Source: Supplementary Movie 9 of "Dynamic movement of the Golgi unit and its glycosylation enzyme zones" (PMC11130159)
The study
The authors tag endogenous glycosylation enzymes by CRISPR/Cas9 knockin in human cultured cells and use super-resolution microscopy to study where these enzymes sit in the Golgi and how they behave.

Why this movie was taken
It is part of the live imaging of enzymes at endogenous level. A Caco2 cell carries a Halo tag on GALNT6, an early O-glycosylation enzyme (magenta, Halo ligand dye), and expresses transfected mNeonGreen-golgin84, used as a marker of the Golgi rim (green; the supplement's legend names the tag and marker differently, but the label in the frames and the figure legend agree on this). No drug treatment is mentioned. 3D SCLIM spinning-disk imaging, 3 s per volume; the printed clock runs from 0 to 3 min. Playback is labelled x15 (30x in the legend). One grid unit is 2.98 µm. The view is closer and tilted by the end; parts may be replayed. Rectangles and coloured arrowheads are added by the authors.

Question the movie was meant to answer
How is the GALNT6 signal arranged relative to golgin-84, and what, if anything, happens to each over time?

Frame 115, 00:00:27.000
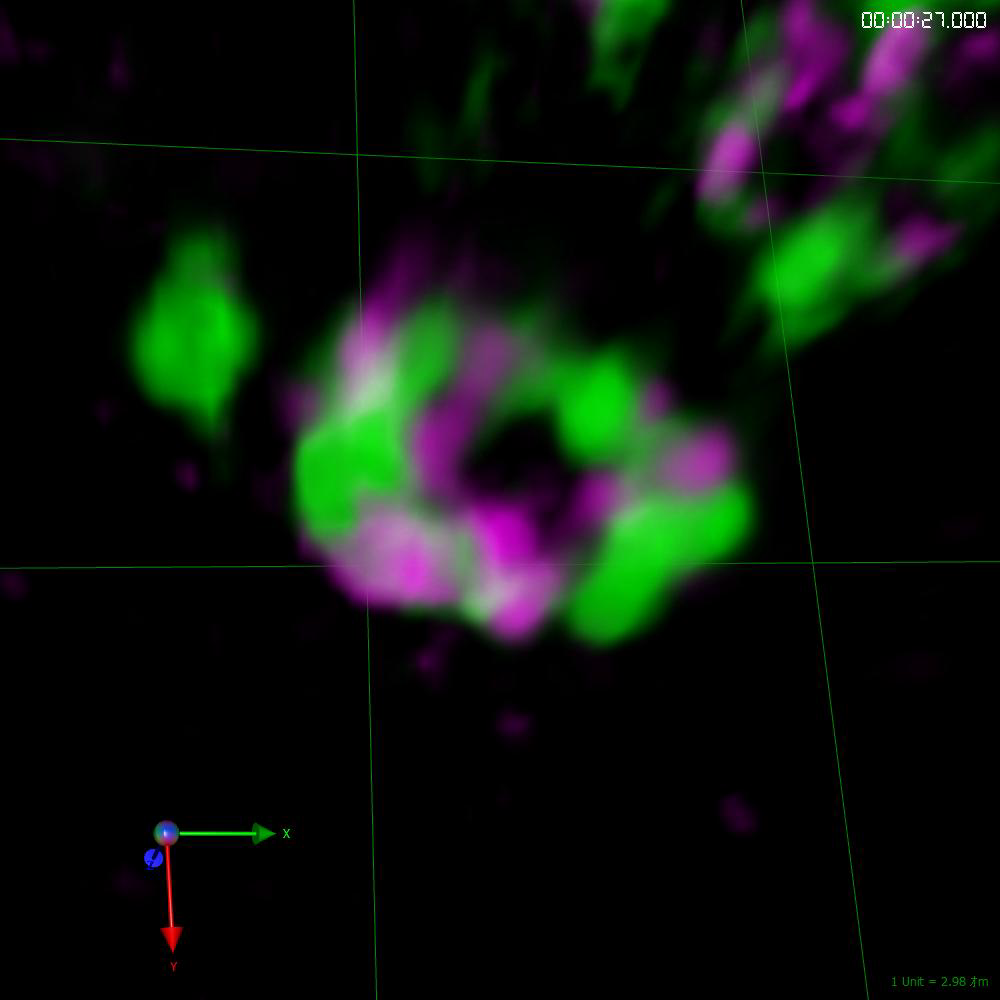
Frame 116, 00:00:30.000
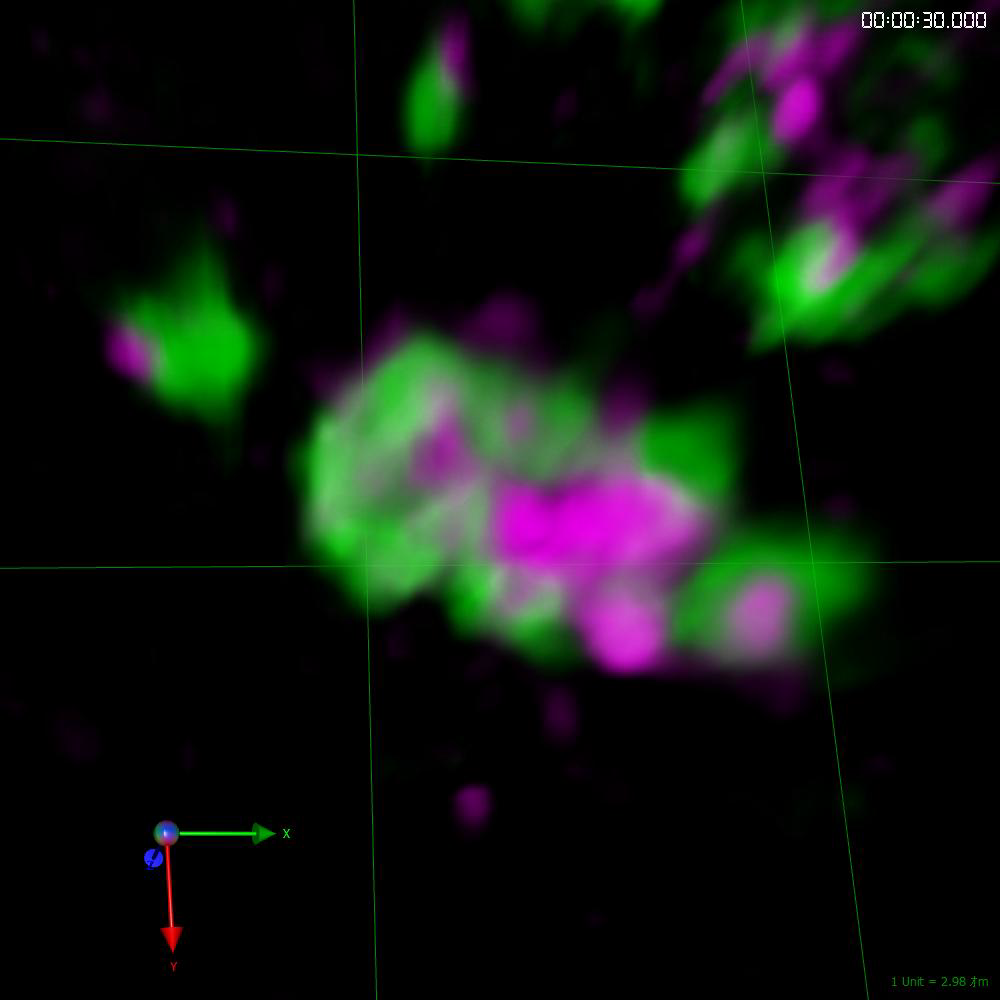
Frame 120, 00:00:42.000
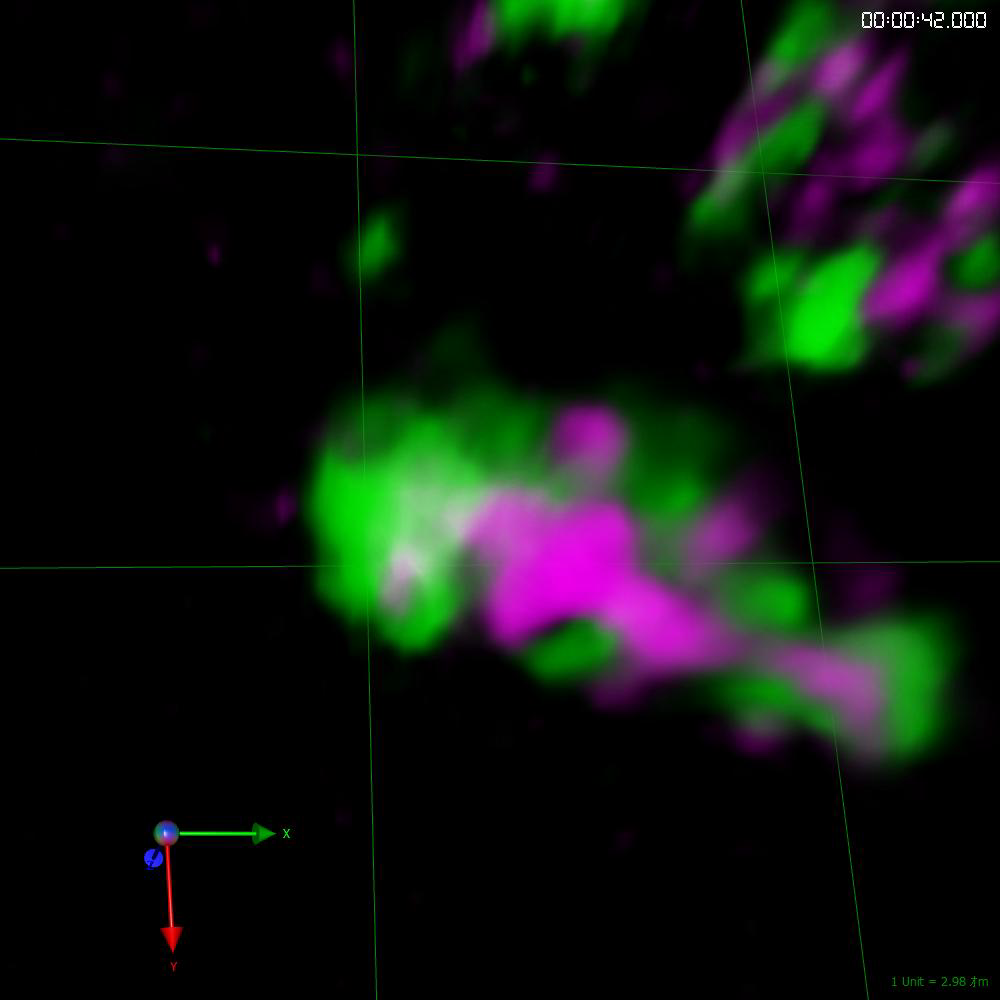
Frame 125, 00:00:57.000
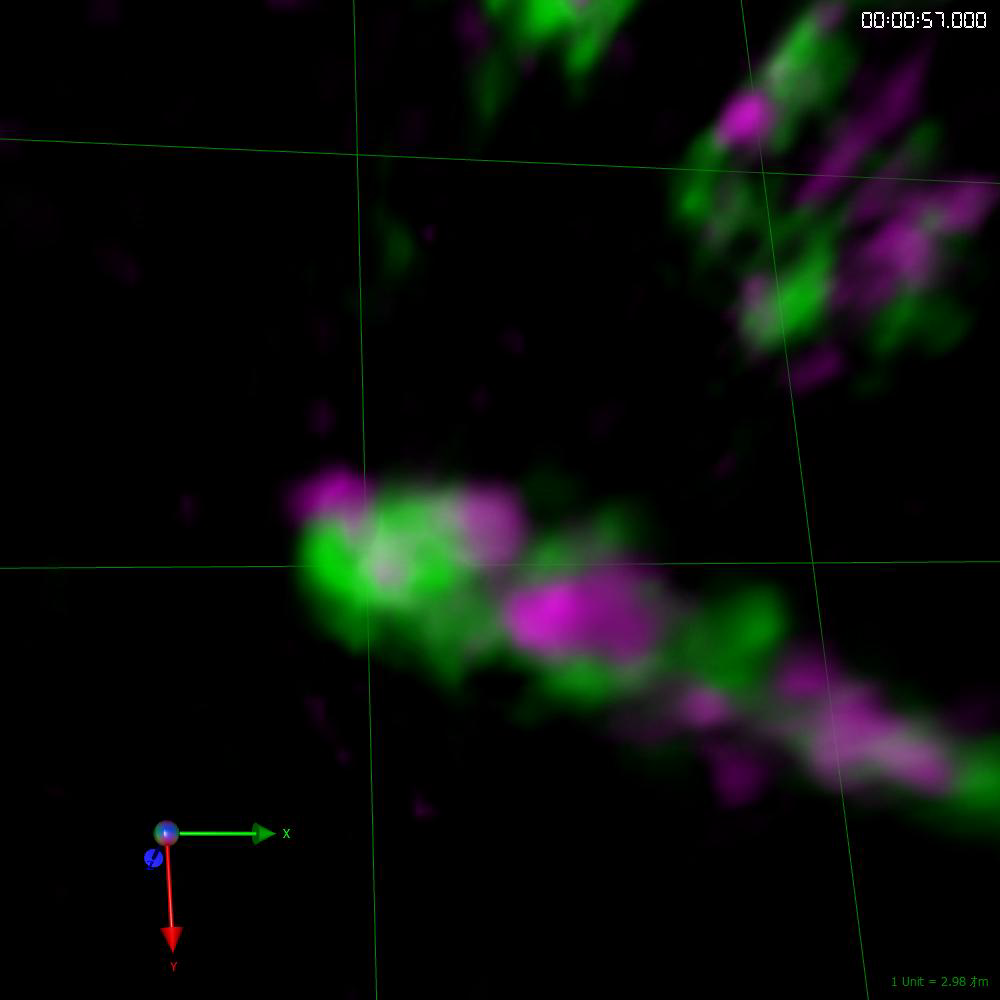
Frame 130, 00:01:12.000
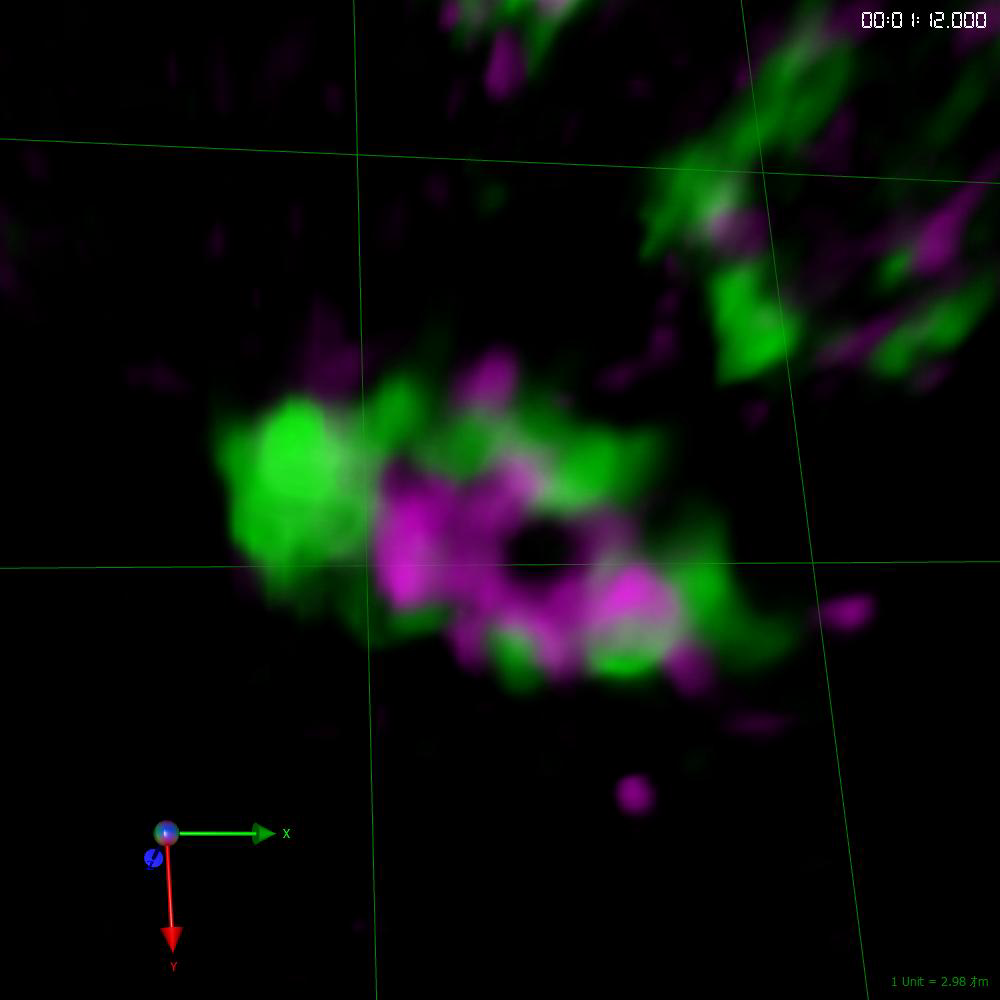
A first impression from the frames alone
One Golgi unit draws out a beaded arm, holds it for tens of seconds, then shortens abruptly. Seen: the unit goes from about 2 µm to a ribbon over 3.5 µm long by 0:57. The arm is still beyond the view at 1:09, and the unit is compact again at 1:12. Golgin-84 tends to cap the extending tip, and GALNT6 patches alternate with golgin-84 along the arm. Shorter extensions recoil within 3-6 s (0:24-0:30). Known: Golgi membranes tubulate and are pulled by microtubule motors. Inference: a rim domain may be the site where pull is applied, with membrane tension driving recoil when a motor lets go. Fission of the arm is a real alternative, because a golgin-84 body is near the far end from 1:21.

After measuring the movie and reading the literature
A Golgi unit stretches, then quickly shortens
One small Golgi unit drew out into a thin arm for about 20 seconds and became compact again within 3-6 seconds; the same paper already shows a Golgi rim stretching, breaking and shortening, so this is one more example, and the cropped view cannot show whether this arm broke.

An isolated Golgi unit at the lower right of a Caco2 cell changes shape strongly within a minute. This is one event in one measured unit. The decisive test, following the arm's tip at 1:09-1:12, cannot be run because the tip lies outside the picture.

In the straight-down view the unit is about 2 µm long at the start, 2.8 µm at 0:30-0:45 and at least 3.8 µm by 1:06-1:09, while its mean width falls from 0.62 to 0.42 µm. One volume later it is 2.8 µm, and at 1:15 2.2 µm. All 8 volumes from 0:48 to 1:09 are long. The close-up replays the same data. The field shifts by no more than 0.06 µm, and a 2 µm disc cannot look 3.8 µm long by turning. Stretch and shortening are real.

Golgin-84 is richer at the visible tip than at the near end in 6 of 8 extended volumes; at 1:00-1:03 it is not. GALNT6 is in the arm in 4 volumes and has largely left by 1:09. The arm has near-breaks at 1:00-1:06 but looks continuous at 1:09.

Whether it recoiled or broke is open. For recoil, normalised golgin-84 in the unit is 0.106 before and 0.104 after, and a shorter extension at 0:21-0:27 shortens with no green body shed. Against a clean recoil, GALNT6 is 0.094 before, then 0.088 and 0.077, and from 1:21 small golgin bodies, 0.7-8.8% of the unit's signal, sit on the same line, one apparently leaving at 1:33-1:42. Losses of that size are below the scatter. Against scission, no green fragment is seen at 1:12-1:18. The near end steps 0.37 µm away from the arm at 1:09; a change of load is only an inference.

Movie 5, 1 of 5 opened, supplies the model: a rim draws out an arm, the arm is cut, and the stub shortens to a ring about 9 s later, though a bump is present again at 2:51. The paper prints this as elongation, cleavage and transport in Fig. 5c, and suggests tension as a cause of elongated units. Extension and retraction of Golgi tubules is also published under drugs. I favour scission with stub shortening (about 50%) over whole recoil (about 33%). Pulling by motors at a rim domain is untested.

What is left as new is small: one more event, with an enzyme in view that enters and leaves the arm. The uncropped volumes would settle it.

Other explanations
1. Recoil without scission (about 33%). For: golgin signal in the first 2.5 µm rises from 0.069 to 0.103 of reference and the total returns to its earlier value; one shorter extension shortened at 0:21-0:27 with no green body shed (a small magenta spot lies near the tip at 0:21); reversible Golgi tubules are published. Against: projected signal drops when the disc is edge-on, so the recovered signal is partly geometric; GALNT6 does not fully recover; the tip is off-picture.
2. Attachment to another unit or tubule beyond the border, stretched and then released (about 10%). For: the authors suggest elongation by tension between units. Against: after the pan at 3:00 only small bodies are seen on that side, but that is nearly two minutes later.
3. Rotation of a constant disc (under 5%). For: ring and edge-on looks alternate, so some rotation occurs. Against: a disc about 2 µm across cannot project to 3.8 µm.
4. Drift, splice or smear within a 3 s volume (under 3%). Against: field shift at most 0.06 µm, and the arm is present in 8 of 8 consecutive volumes.
The first reader's motor pull at a rim domain can sit under 1 or the main reading; it is untested.

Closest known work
Nearest: PMC11130159 (opened, source). Same: cell type, golgin-84 marker, 3 s volumes, rim elongation and scission (Fig. 5c, Movie 5). Differs: no enzyme channel there, and shortening of the stub is not discussed. Left as new: one more event, with GALNT6 in view.
PMC4530959 (opened in passages): Golgi tubules with GRASP55 or GalT repeatedly extend and retract, with dilated parts. Differs: NRK cells under brefeldin A with PKA inhibitors, over minutes.
PMC5665954 (opened in passages): fission of RAB6 carriers at Golgi hotspots with KIF20A and myosin II; membrane tension offered as a possibility. Differs: carriers, no unit stretch.
PMC4021352 (opened in passages): motors and longitudinal tension in carrier shape and fission. Differs: ER-to-Golgi carriers.
PMC4213061 (abstract only): Golgi tubules with resident enzymes depend on PLD2.
PMC6294550 (abstract only): enzymes in the cisternal interior, trafficking machinery at the rim of mini-stacks.

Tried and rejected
A region-based length broke the thin arm into pieces in frames 32-35, so a fixed-axis profile was used. A first drift measure failed on a library argument. In Movie 5 automated length was unreliable because the ring split at thresholds; scission there is judged by eye and by the authors' arrows, so the signal budget was not validated on a known scission. That budget is therefore not decisive; projected intensity also varies with tilt. A constant golgin cap was rejected (6 of 8 volumes only). Other units of this movie were not measured.

